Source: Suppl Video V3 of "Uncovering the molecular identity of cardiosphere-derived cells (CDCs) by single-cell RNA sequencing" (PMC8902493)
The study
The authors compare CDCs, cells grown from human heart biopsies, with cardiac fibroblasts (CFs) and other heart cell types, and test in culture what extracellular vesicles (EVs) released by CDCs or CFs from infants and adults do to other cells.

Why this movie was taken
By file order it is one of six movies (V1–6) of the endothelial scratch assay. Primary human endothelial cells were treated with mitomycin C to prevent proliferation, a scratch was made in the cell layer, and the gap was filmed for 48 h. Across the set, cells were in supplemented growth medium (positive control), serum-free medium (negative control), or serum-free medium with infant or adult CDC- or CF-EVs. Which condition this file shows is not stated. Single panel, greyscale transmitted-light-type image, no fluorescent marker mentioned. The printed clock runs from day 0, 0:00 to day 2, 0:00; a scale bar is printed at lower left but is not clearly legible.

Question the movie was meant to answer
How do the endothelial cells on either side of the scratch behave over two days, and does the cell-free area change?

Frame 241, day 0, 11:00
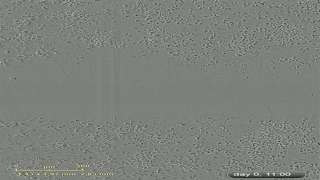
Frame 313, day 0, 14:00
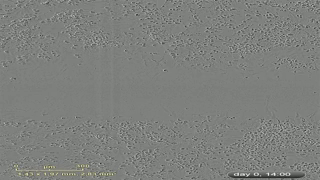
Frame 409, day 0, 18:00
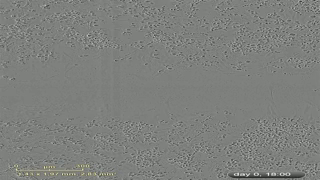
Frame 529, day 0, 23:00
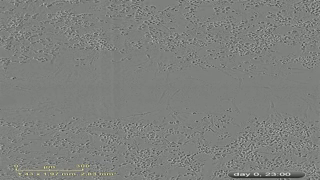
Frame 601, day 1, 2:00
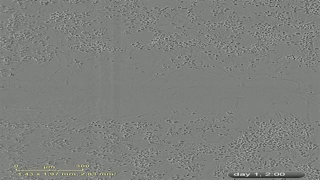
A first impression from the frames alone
Thin cells or processes repeatedly use the same exit corridor from the densest part of the front. Seen: a thin process appears at one spot on the patch front by 11:00. Longer processes, a two-piece file, a thread with a small triangular body, and then single spindles or bent processes occupy nearly the same lane until about day 1, 8:00, while the patch front barely moves. Inference: this may be more than chance protrusion. One leader could leave matrix, membrane remnants or aligned fibres that later cells follow, or a local substrate scratch could guide them. It could also be one long-lived flat cell changing visibility. Hourly sampling cannot yet separate these.

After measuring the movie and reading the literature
Stretched endothelial cells leave one spot in file
In one scratch-wound film, two or possibly three very elongated blood-vessel-lining cells left one spot of a nearly stationary edge one behind the other, in a strip that was empty before and afterwards; whether they were joined, or followed a trail, was not tested, and the spot is not clearly special.

Two limits come first. Nothing here is labelled and there is one image per hour, so cell number, cell contact and any trail remain untested. And a scan following each lane's own front found runs of connected ridge of 8 h or more in 22 of 78 lanes of this movie and 22 of 78 in the serum-free control. It is not specific, but it removes the claim that this lane is unique.

The supplement identifies the movie as endothelial cells with an infant CDC preparation. The file repeats 49 hourly images, and the field is squashed vertically (the vertical scale is inferred), so the spindle at 16 h is roughly 190 um long.

What the first reader saw is there, in 1 lane of 1 movie. A process leaves the dense patch at about 10 h and reaches mid-gap by 16 h. A second element follows; at 21 h a thread joins two small bodies, and rays fan from the rear body to the front. The rear body then hardly moves for about eight hours, another spindle is in the lane at 30-32 h, and the lane is empty from about 34 h. The patch edge stays within about two pixels after 12 h.

One stationary cell is unlikely: there are two outward tracks and a short third, and two bodies coexist at 16-22 h. Repeated use of an emptied corridor is not shown either, because the lane is never vacant between 16 and 32 h. In a fixed strip the lane has the longest connected run of 39 overlapping lanes, 9 h against 6 h for the next independent one, but the ridge is broken from 24 to 30 h and the strip was chosen around it. A leader and a touching follower is my preferred inference, at about even odds; chance sharing of a strip is the main rival. Exit events along the front are no more clustered than uniform placement, though that count merges files.

A permanent guide is poorly supported. The lane ranks 22nd percentile before entry and 43rd after 34 h, and early positions are not preferentially reused 17-23 h later; reuse at 12 h exceeds shifted controls, which continuous occupation would also produce. A short-lived trail is not excluded.

The paper reports cell-free area only. Endothelial leaders coupled to followers are known, as are contact-based chains and footprints in other cells. I score this as one ordinary, unmarked example. Nuclear labels with images every few minutes would settle cell number; matrix or membrane staining would test a trail.

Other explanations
1. Independent exits sharing a strip by chance (0.3). For: exits are scattered; 14 (or 9) x-time events, most crowded 16-px lane no more than uniform placement gives (P=0.81 or 0.99); other V3 lanes carry successive or parallel tracks (x 160-176, 224-240); ridge runs of 8 h or more are common, 22 of 78 lanes. Against: longest fixed-strip run, and a thread between two bodies at 21 h. The event count merges a file into one event (1 in this lane), so it is weak.
2. Trail left by the leader (0.08). For: the follower stays within a few px of the leader's line; early pixels are reoccupied 12 h later above shifted maps (0.31 v 0.14). With this lane left out one 12-h pair is also above (0.43 v 0.31) and another is not clearly so (0.485 v 0.264, P=0.11). At a 16-h lag there is no clear excess (0.34 v 0.23, P=0.09). Against: no excess at 17-23 h (0.20 v 0.25; 0.22 v 0.24). Continuous occupancy explains the early excess.
3. Groove in the plastic (0.03). Against: 22nd percentile before entry, empties at 34 h, later processes cross it. An invisible groove is not excluded.
4. One long-lived cell throughout 10-32 h (0.09). Against: two bodies at 16-22 h and advancing tracks. But one very long cell with two thick parts could mimic part of this at hourly sampling, and the rear body at about 20-28 h is probably one cell.
5. Display or compression artefact: rejected; it persists and moves over many distinct images.

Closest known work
Nearest opened: PMC4776176 (passages). HUVEC leader cells lead clusters and join followers by actin cables and discontinuous adherens junctions. Same: endothelial leader and follower at a wound edge. Differs: coherent migrating sheets. Left as new: only one example of a thin file leaving a stalled patch in serum-free medium with added vesicles, junctions unseen.
PMC3367809 (passages): neural crest chain model; leader-follower contact promotes persistence, a path of least resistance alone does not suffice. Differs: cell type, model.
PMC8257581 (passages): cells leave long-lived footprints that bias later paths; tests the trail idea directly, which this movie cannot.
Not opened, abstract or opening only: PMC7190671 (exosome reporter, pathfinding), PMC9091308 (vesicle-rich trails, breast cells), PMC13404086 and PMC8110786 (asymmetric junctions between endothelial leaders and followers).

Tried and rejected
Near-front lane occupancy: contaminated by edge cells, saturates in V2. Pixel reoccupation: positive at 12 h, not clear at 16 h, negative at 17-23 h; cannot separate persistence from reuse. x-time event count: merges the file into one event. Front-adapted ridge scan over V2-V5: flags 22/78, 22/78, 5/78 and 3/78 lanes (V3, V2, V4, V5), so it is not specific and goes against calling this lane unique; V2's empty-gap noise (95th percentile 8.0) is above the threshold of 7 used. Fixed-strip scan: this lane longest, 9 h, but the strip was chosen around it. First ridge run gave no output, rerun in a check. All ranks are descriptive because the lane was picked beforehand by eye.

